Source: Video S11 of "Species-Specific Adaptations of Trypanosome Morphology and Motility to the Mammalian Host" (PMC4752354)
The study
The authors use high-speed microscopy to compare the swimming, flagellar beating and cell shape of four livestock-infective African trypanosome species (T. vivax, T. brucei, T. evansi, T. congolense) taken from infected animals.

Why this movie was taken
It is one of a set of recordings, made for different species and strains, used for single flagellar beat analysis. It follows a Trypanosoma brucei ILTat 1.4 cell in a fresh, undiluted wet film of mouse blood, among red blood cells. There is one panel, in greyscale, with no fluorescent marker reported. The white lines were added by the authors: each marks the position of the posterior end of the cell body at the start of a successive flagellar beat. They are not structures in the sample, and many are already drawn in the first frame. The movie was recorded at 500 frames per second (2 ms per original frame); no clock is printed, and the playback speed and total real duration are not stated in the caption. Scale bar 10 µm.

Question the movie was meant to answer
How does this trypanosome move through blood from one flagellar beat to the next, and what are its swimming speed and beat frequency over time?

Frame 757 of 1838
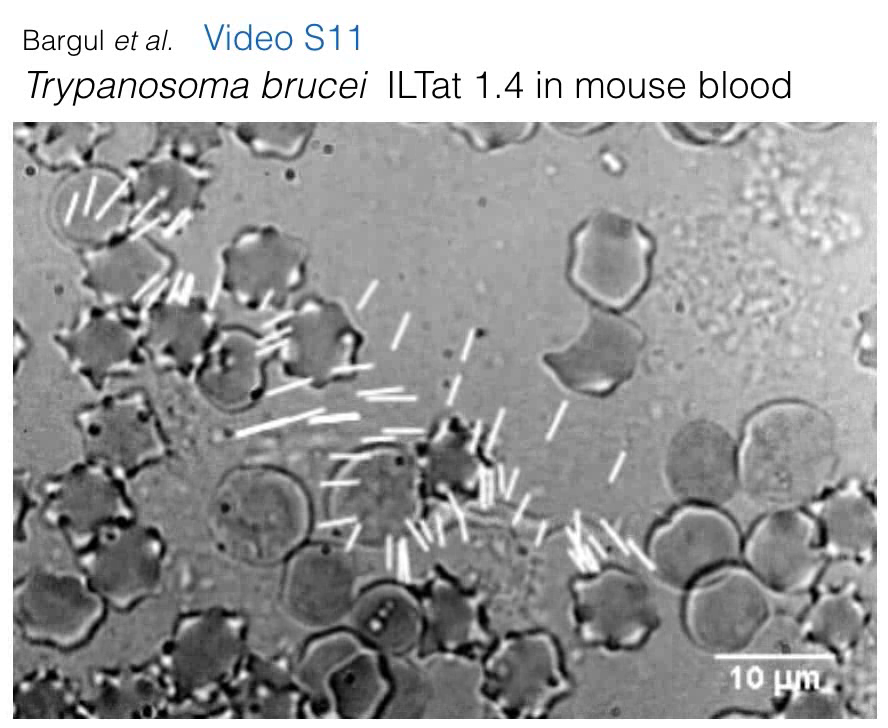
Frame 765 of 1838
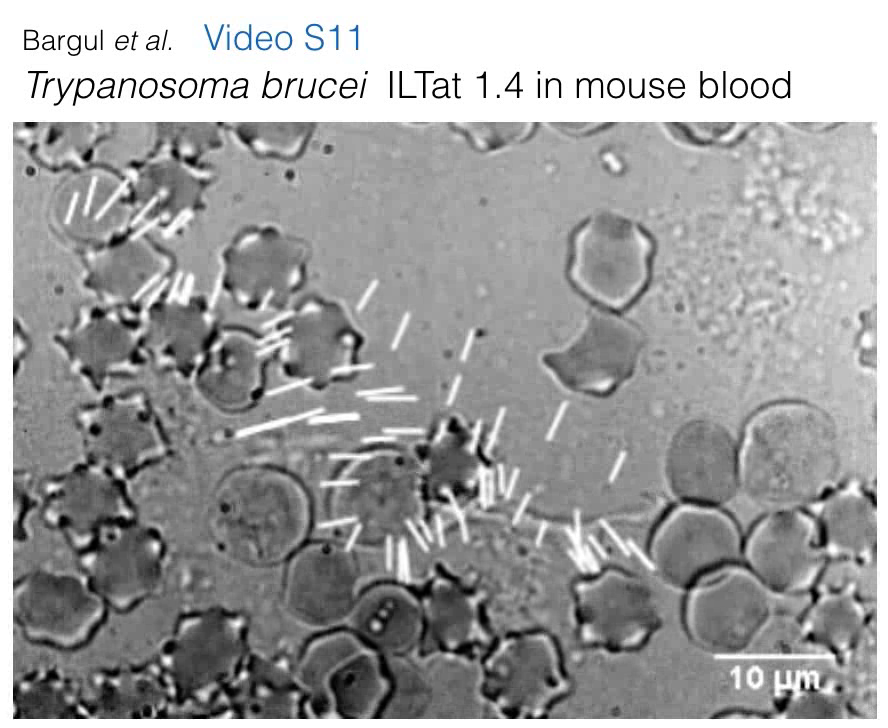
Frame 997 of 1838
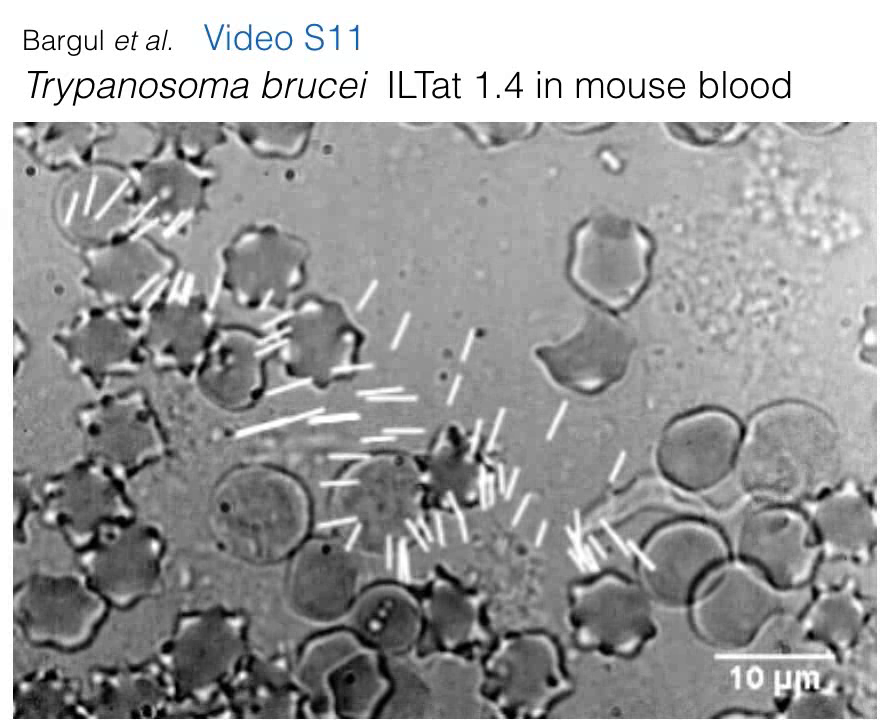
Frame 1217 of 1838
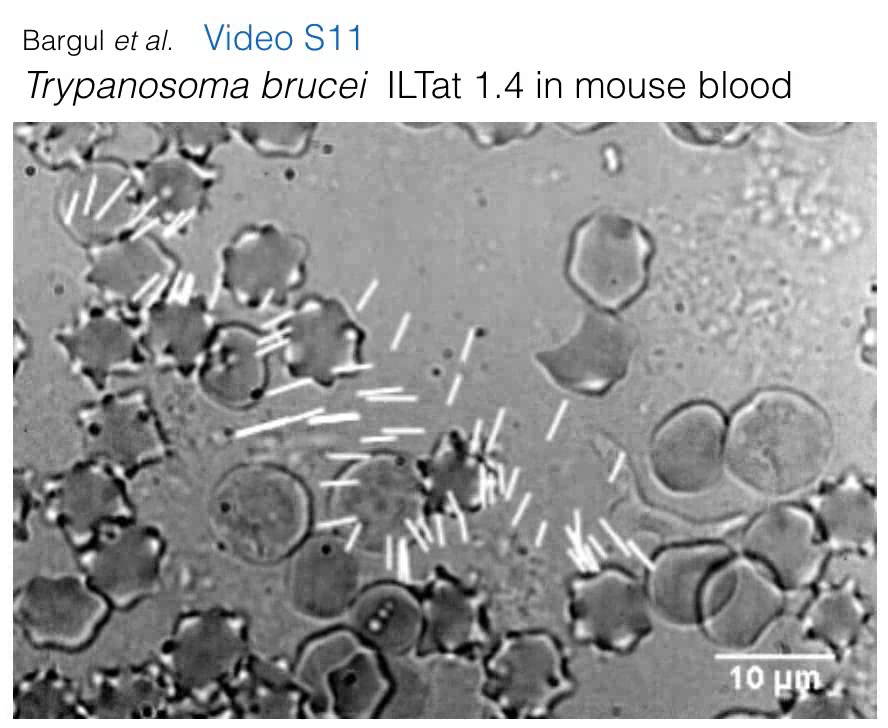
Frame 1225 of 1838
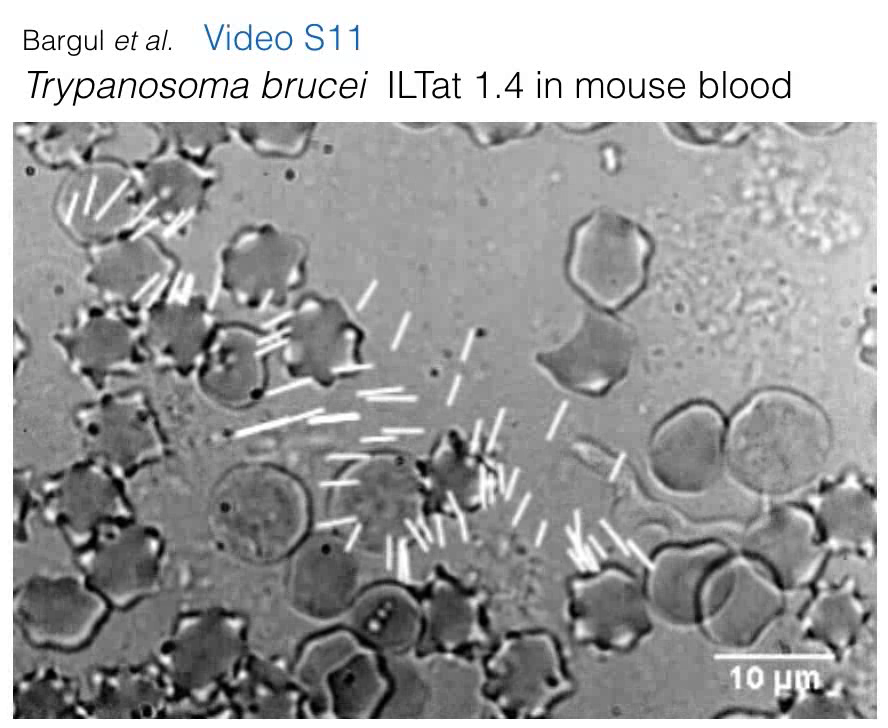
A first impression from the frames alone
Reversal follows a failed gap entry after a delay, even though the gap has been widened. Seen: the slender front enters the junction by about 892-945, and the cells there separate by about 2 µm and later about 4 µm. The thick rear stays outside, the body folds into an S around 1155-1207, and the rear then leads away. The gap was wider at reversal than at entry, so simple blockage by a closed gap does not explain the timing. Inference: sustained bending or drag on the front, or loss of wall contact, may trigger the switch to base-to-tip beating after several beats. Established: published work links backward swimming in T. brucei to mechanical confinement. One event could be coincidence.

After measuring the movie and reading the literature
Parasite backs out from between red cells
In one recording, a trypanosome pushed its front through a gap between red blood cells, the gap opened to about 4 µm, and after beating against the cells beyond it the parasite backed out tail first, a known kind of behaviour whose trigger this single event cannot show.

The trigger cannot be tested here. There is one T. brucei cell and one sustained reversal, only every fourth file frame was decoded, and my automated wave-direction test failed its positive control. What follows is what can be seen.

The flagellum slips between the upper and lower red cells at about frames 845-865. The gap is closed until about 905, 2.1 µm at 965-985, 3.8 µm at 1045-1129 and 5.1 µm at 1201 (kymograph). The reader was right that it was wider at reversal than at entry.

Three details were wrong. The thick body does enter, spanning the gap at about 1005-1137. The front did not fail at this gap: it beat beyond it, among the pale, lower-right and crenated cells, hooking between them at about 1077-1089. The rear bend starts at about 1101-1117, not 1155-1207, and the rear tip is moving out by about 1129. The delay is about 250 frames from gap entry (about 0.85 s, if 6114 ms spans the file), about 130 from first pocket contact, or 12-40 from the hook, so its length depends on the chosen start.

For this event I favour hindrance by cells beyond the gap, at 0.45, hardly above chance timing. Several results count against it. The front touched the pocket for about 130 frames before anything changed. Earlier in the same movie, at 333-445, the flagellum dented another cell, withdrew and swam on forward, so sustained reversal followed 1 of 2 cleft contacts examined. In S14 a T. congolense front passed a gap into open space and still folded back before going through. In S13 a cell runs rear-first with no gap near it. The authors' plot has isolated reversed beats earlier in this recording. Loss of wall contact is not seen at the switch.

The source paper plots this reversal in Fig 6D and describes backing "through an obstacle-free area"; Fig 4D uses the movie only for forward swimming, and neither mentions the gap. Heddergott 2012, the nearest work, already proposes beat reversal as an escape from traps, and Schuster 2017 describes halt and reversal under hindrance.

What remains new is small: gap widths around one such event, with the entrance still open. A decisive test would film many T. brucei cells at gaps of known width, with open or closed space behind, and in cell-free fluid, and compare times to reversal.

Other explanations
(1) Spontaneous reversal that happened to fall here. For: isolated negative-frequency beats near beats 25 and 36 of this recording; stops "without obvious mechanical hindrance" in the text; random reversals without obstacles in Heddergott 2012; S13. Against: the only sustained backward run in this recording follows contact with cells. About 0.4.
(2) The reader's cumulative trigger (sustained bending or drag, or lost wall contact, after several beats). For: about 0.85 s between gap entry and reversal; about 130 frames of pocket contact before the switch; withdrawal in S14 and the delay in the S9 text are compatible. Against: loss of contact is not seen, since body and front still touch cells at 1101-1133; no series of events or doses. About 0.12.
(3) Recoil of squeezed red cells pushing the parasite out. For: the lower-left cell is deformed at about 1077-1089 and 1177-1225. Against: backing continues for hundreds of frames after exit, and the authors score base-to-tip beats. About 0.03 as the whole cause.

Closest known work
Nearest: PMC3499580 (Heddergott 2012, opened). T. brucei in close-spaced pillars or collagen reverse the beat and swim backward, proposed as escape from traps and dead ends on mechanical resistance; unconfined reversals are random and not sustained. Same: species, reversal under confinement. Differs: populations among rigid obstacles, no single-gap width or delay.
PMC5570225 (Schuster 2017, opened): a fly-stage cell in tsetse tissue is repeatedly halted and reverses to take a new path, said to be characteristic of bloodstream forms under hindrance. Differs: stage and setting.
PMC6759355 (Doro 2019, opened): T. carassii swims backward in compact fin tissue. Differs: species.
PMC4752354 (source, opened): reports this reversal without the gap.
PMC10745224: abstract only.
What is left as new: gap widths around one such event in deformable red cells, showing the entrance open at reversal.

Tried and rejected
Pixel power spectra for beat frequency gave no usable peaks beyond a roughly 12-frame one in nearly all windows, probably encoding. Space-time correlation for wave direction failed on known forward and backward stretches, and was positive at 981-1041 during forward travel, so it was dropped. Ridge tracking in the pocket was too jumpy to count beats. The first scale-bar threshold missed the bar (redone). S9 frames were too cluttered to time. My first idea that a closed pocket explains withdrawal in general was dropped after S14.

